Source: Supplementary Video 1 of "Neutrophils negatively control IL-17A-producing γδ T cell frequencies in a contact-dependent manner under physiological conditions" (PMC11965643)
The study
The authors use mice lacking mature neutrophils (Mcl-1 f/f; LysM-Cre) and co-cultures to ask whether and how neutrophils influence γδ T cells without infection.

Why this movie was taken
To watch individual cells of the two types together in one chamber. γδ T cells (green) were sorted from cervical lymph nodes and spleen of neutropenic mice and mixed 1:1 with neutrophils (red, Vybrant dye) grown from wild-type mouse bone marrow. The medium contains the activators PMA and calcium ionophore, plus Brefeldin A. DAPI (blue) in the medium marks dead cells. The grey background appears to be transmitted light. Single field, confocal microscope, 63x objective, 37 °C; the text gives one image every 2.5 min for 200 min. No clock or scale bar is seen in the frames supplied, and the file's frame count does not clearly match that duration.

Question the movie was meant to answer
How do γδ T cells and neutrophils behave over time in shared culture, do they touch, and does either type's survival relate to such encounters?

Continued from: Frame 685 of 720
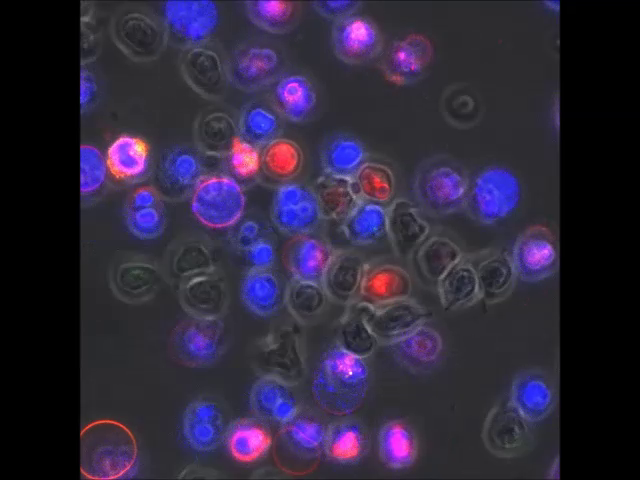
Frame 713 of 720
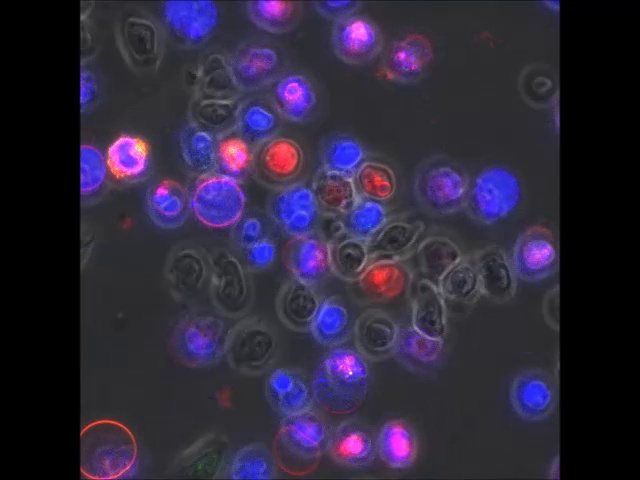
As filming nears its end, living cells, mostly probable γδ T cells, still crawl and reshape, and no cell newly admits DAPI. The ragged cell has apparently become smooth and round, which supports reversible protrusion over injury. One cell leaves a corpse that barely moves, so crawling is likelier than drift. Another travels with a corpse close against it; adhesion, pushing or flow could each explain that. Two neighbouring T cells briefly show γδ label and then seem unlabelled, again favouring spots leaving focus.

A living cell stays pressed against the Vybrant-bright neutrophil as another stretches toward it; the neutrophil broadens but excludes DAPI. Probable T cells also still hold the faint neutrophil, which has had such a neighbour for more than 100 min without either side admitting DAPI. Single cells may have swapped, but this is the longest-lasting association in view. The dim neutrophil looks smoother, so prolonged blebbing still has not ended in lysis. Loose Vybrant-stained scraps, probably membrane shed by dead neutrophils, appear without DAPI.

Only about five neutrophils remain intact, whereas many T cells do, although repeated contact has not promptly killed either type here.

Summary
PMA and ionophore drive both cell types without antigen or infection. The file holds 80 distinct images, each shown for about nine frames; at the stated 2.5 min per image, frame 145 is 40 min, frame 325 is 90 and frame 713 is about 198, and nothing faster than 2.5 min can be followed. γδ T cells first polarise, and one sweeps its label into a cap by frame 19. A small, probable neutrophil admits DAPI by frame 61. By frame 145 neutrophils die in a wave, probably mainly from the drugs. Some nuclei swell and fill with DAPI, some cells balloon inside a Vybrant rim, and others shrink, bleb or stain gradually. Lysis continues through frame 325 and, more sporadically, to frame 523; I noted no new lysis afterwards. Labelled T cells mostly exclude DAPI, with two probable deaths, by frames 415 and 497. Late on, living cells, mostly probable T cells, ruffle, stretch and crawl among corpses, though drift moves cells too. Of roughly twenty-five Vybrant-bearing cells at frame 1, some cut by the field edge, about five intact ones remain by frame 713. Cells entering and leaving prevent a closed survival count.

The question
The movie answers this partly. The two types clearly touch. Most contacts are brief and repeated (frames 1–145, 577–587, 641–685), but a faint neutrophil keeps probable T cells pressed against it in every image from frame 325 to 713, more than 100 min, with no DAPI entry on either side. Neutrophil loss is heavier than visible T-cell loss. Several neutrophils lyse with no T cell visible against them (frames 145, 325, 523), so contact seems unnecessary. Three others had been touched by a T cell that left before they lysed (by frames 163, 263 and 505), so contact could still contribute. One T cell probably died about 10 min after settling against an intact neutrophil (frame 497), while another touching the same neutrophil did not, so cause is not established. Whether neutrophils alter T-cell survival or function stays open: there is no single-type control, tracking is incomplete, fading label leaves identities uncertain, and soluble effects are invisible. In a mouse psoriasis model, neutrophils restrained γδ T cells through oxidase-derived oxidants (PMC9709482); this movie carries no oxidant or cytokine readout.

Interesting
Ballooned neutrophils keep DAPI-stained material inside a Vybrant rim, nearly unchanged in intensity in two of them, from before frame 235 to 713. Chromatin may decondense while the plasma membrane still confines it, meaning stalled NETosis or swelling necrosis. I am confident of the retention, not the mechanism. The early wave, by 40 min of filming, fits the fast membrane opening reported with an ionophore better than the roughly 1.5 h reported for PMA alone (PMC5423591), though the delay after drug addition is unknown. Each drug alone, with oxidase, PAD4 or gasdermin D inhibition, could separate these.

A few neutrophils resist the stimulus, and blebbing does not commit them to death. One excludes DAPI from frame 1 to 713, ragged and blebbing early, then smooth and round from about frame 397; its neighbour and the faint neutrophil also bleb and later smooth, and a dim one blebs almost throughout. Differences in maturity, oxidase output or membrane repair are possible; my confidence is moderate. Maturity markers and an oxidant probe, followed by tracking, could test this.

The long association on the faint neutrophil, with flattened junctions and T-cell tails pointing away, suggests real adhesion rather than drift, and its neutrophil is one of the few survivors. Whether T cells protect it, or it merely lives long enough to be held, is unknown; my confidence in adhesion is moderate, in protection low. A stable T-cell label, randomised-position analysis, integrin or chemokine-receptor blockade, and flow-free single and mixed cultures would help.

